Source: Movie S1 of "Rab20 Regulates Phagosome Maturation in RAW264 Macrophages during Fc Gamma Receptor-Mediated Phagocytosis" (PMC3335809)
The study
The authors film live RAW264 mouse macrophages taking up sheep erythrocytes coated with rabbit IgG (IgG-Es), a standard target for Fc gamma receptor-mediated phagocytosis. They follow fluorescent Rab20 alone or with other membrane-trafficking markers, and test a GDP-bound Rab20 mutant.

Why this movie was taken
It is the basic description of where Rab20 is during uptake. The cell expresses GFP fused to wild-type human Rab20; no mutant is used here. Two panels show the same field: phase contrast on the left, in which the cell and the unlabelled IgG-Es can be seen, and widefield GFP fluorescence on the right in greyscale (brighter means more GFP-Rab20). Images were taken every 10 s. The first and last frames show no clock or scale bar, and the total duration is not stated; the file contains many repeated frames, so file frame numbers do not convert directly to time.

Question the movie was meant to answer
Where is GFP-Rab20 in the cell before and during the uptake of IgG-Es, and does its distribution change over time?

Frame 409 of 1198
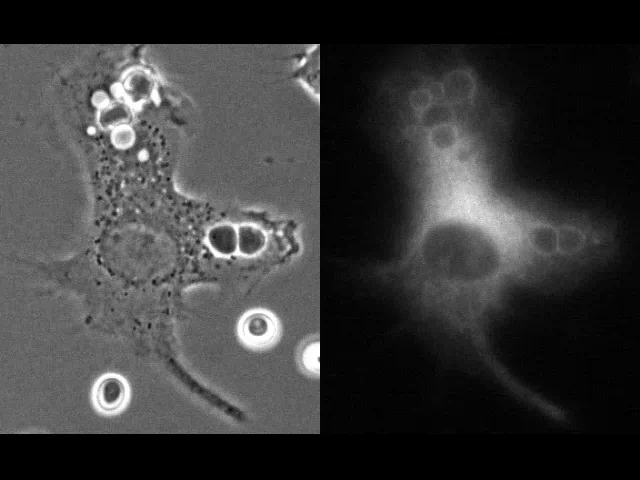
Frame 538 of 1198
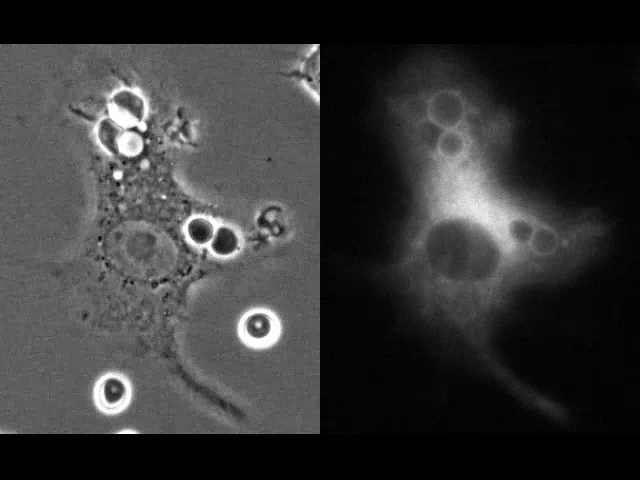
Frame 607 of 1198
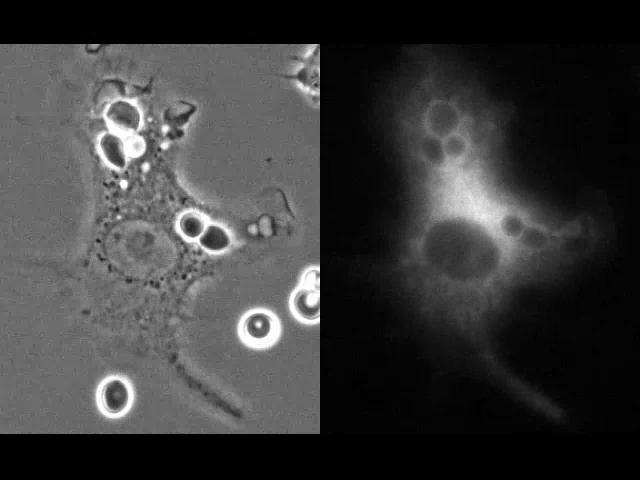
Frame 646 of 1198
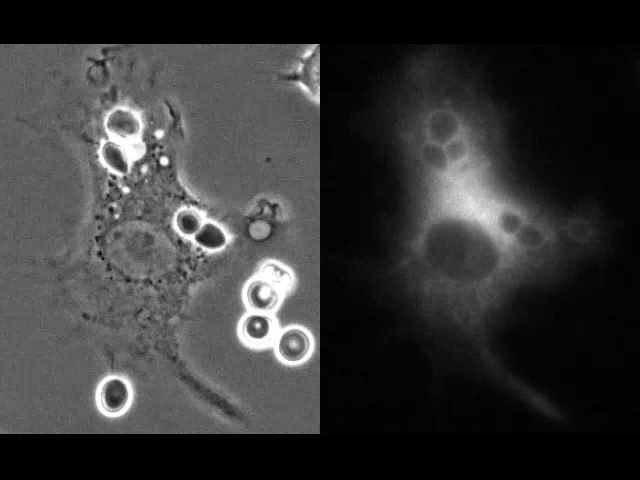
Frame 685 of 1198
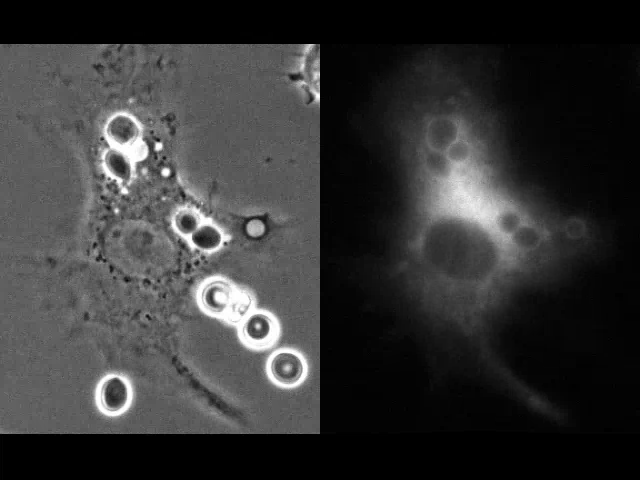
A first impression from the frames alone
Rab20-positive macropinosomes very probably fuse with a young phagosome, inflate it, and the added fluid is later lost. Seen: separate GFP-Rab20 rings beside the newer end phagosome at 408 form a joined outline at 442. By 476 a single larger rim encloses both the dark erythrocyte and a phase-bright fluid space, which shrinks by 607. Inference: heterotypic fusion delivers fluid and Rab20-bearing membrane, so part of a phagosome's Rab20 may arrive with macropinosomes rather than by direct recruitment. In other macrophages, Rab20-positive endosomes enlarge mycobacterial phagosomes (PMC5432432). The same process on an IgG-erythrocyte phagosome within minutes of uptake is worth following.

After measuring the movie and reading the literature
Fluid vacuoles merge into a freshly swallowed-cell compartment
In one live macrophage, two fluid-filled vacuoles carrying the protein Rab20 merged, within about 40 seconds, into one compartment holding a freshly swallowed red blood cell, which became larger and then smaller again.

The tests that would settle this biology (a fluid tracer, optical sections, loss of Rab20) cannot be run on these files. What follows is 2 mergers into 1 phagosome in 1 cell.

The event is real. At the ruffling end of this GFP-Rab20 macrophage, a newly swallowed erythrocyte sits in a Rab20-rimmed phagosome with phase-bright vacuoles beside it. The first, small and faintly rimmed, is lost between frames 409 and 417, when the phagosome becomes teardrop-shaped and gains a bright crescent. The second keeps a clear GFP wall and dark phase line up to 427; at 437 the outline is a figure-of-eight with one continuous bright interior, and by 447-457 it is a single rounded body. Septum contrast falls from 26 to 10 to 2 grey levels while the outer rim persists. The merged area, 1253 px, is close to the sum of the parts, 1308 px. At about 10 s per image, both mergers fit in about 40 s. Overlap would have left both walls visible, as where other vacuoles touch the older phagosome.

The interpretation is partly supported. 'Macropinosome' is inferred: the second vacuole appeared in the ruffling region with a weak rim that strengthened, but it arose touching the older phagosome. The later decrease is real in outline (area down 19% by 607), yet part may be change of shape, and the erythrocyte's dark profile nearly doubles, so fluid loss is probable rather than shown. By 665-725 the bright space is nearly gone.

Fusion must bring in Rab20-bearing membrane, but three results speak against a large role: this phagosome was already rimmed, rim contrast shows no clear step at fusion, and a right-end phagosome gained a rim with no visible vacuole joining.

Of 4 phagosomes looked at here, 1 shows the merger clearly, the older end one probably (101-171), and 2 not. None of 4 other movies shows it at the sampling used, though in Movie S2 two phagosomes appear to merge with each other.

The source passages read do not mention it; Figure 1 shows the same cell before and after without comment. The process is known: Rab20-positive vesicles enlarge mycobacterial phagosomes in this cell line (PMC5432432), and macropinosomes fuse with young phagosomes in Dictyostelium, with mammalian examples cited (PMC13143211). What is left as new is one example with an IgG-coated erythrocyte.

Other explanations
1. Two vacuoles overlapping in depth. For: widefield projection, no sections. Against: overlap should leave both rims and crossing arcs; here the septum vanishes (26 to 2 grey levels) while the outer rim stays, the outline rounds up and nothing separates again. About 4% for M2.
2. Pockets of one phagosome still joined by necks. For: bright pockets appear to leave the older phagosome at 191-281, and small bright bodies appear beside the newer one at 409-417. Against: M2 was separate from the newer phagosome for about 20 images, with a closed ring and dark phase line up to 427. About 12% for the small vacuole, 3% for M2.
3. M2 is fluid and membrane shed by the older phagosome, not a macropinosome. For: birth at its corner; a bottom vacuole at 261-281 looks pulled from it. Against: M2's rim was at first fainter than its supposed parent's. About 20%.
4. Focus, bleaching, display or splice artefact. Against: neighbouring structures in the same images keep sharp rims; only this boundary disappears, in both channels. Under 2%.
5. Later decrease is only change of shape or erythrocyte turning/swelling. For: dark profile nearly doubles; size at 447 exceeds the spherical volume prediction. Against: rim area falls 19% and ends below the summed volumes. About 30%.
6. Overexpressed GFP-Rab20 promotes the fusion. Untested here; no non-expressing comparison.

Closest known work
Nearest: PMC5432432 (opened, passages). In RAW264.7 macrophages EGFP-Rab20-positive vesicles fuse repeatedly with M. tuberculosis phagosomes and enlarge them. Same: cell type, overexpressed tag, fusion and swelling. Differs: bacterial cargo, persistent Rab20 phagosomes with enlargement scored at 24 h, no early decrease in the passages read.
PMC13143211 (opened, passages): Dictyostelium macropinosomes, dextran-labelled, cluster around yeast and bacterial phagosomes within 30 s and fuse, PIKfyve-dependently. Same: early macropinosome-to-phagosome fusion. Differs: amoeba, content tracer, no Rab20 in the passages read. It says such fusion has also been observed in mammalian cells, citing Salmonella and Shigella work.
PMC4004979 (opened, passages): Rab20 on IgG-bead phagosomes in RAW264.7 for about 20 min, delaying maturation; no macropinosome fusion in the passages read.
PMC9203271 (abstract opening only): macropinosome shrinkage by ion efflux, which eases vesicle budding; a possible basis of the later decrease. PMC4868309, PMC7485983 (abstract openings only): macropinosomes and Shigella vacuoles.
Left as new: one example on an IgG-erythrocyte phagosome, early, with a later decrease in size.

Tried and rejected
Overlap in depth was tested by septum profiles and rejected for M2; the small first vacuole was judged by eye and outline area only. Splice, repeat and key-frame effects were mapped. Vacuole fusion as the general source of phagosomal Rab20 was checked at the right end, where a rim appears without it. Movie S4 was zoomed at one uptake site: a small bright vacuole nearby, no merger into the new phagosome seen. The contour at 437 traced mainly the phagosome lobe and was not used as merged size. A Rab20 step at fusion was looked for and not found: rim contrast changes by a few grey levels on an uneven background. Shrinkage based on bright pixels alone was rejected because the erythrocyte profile grows at the same time.

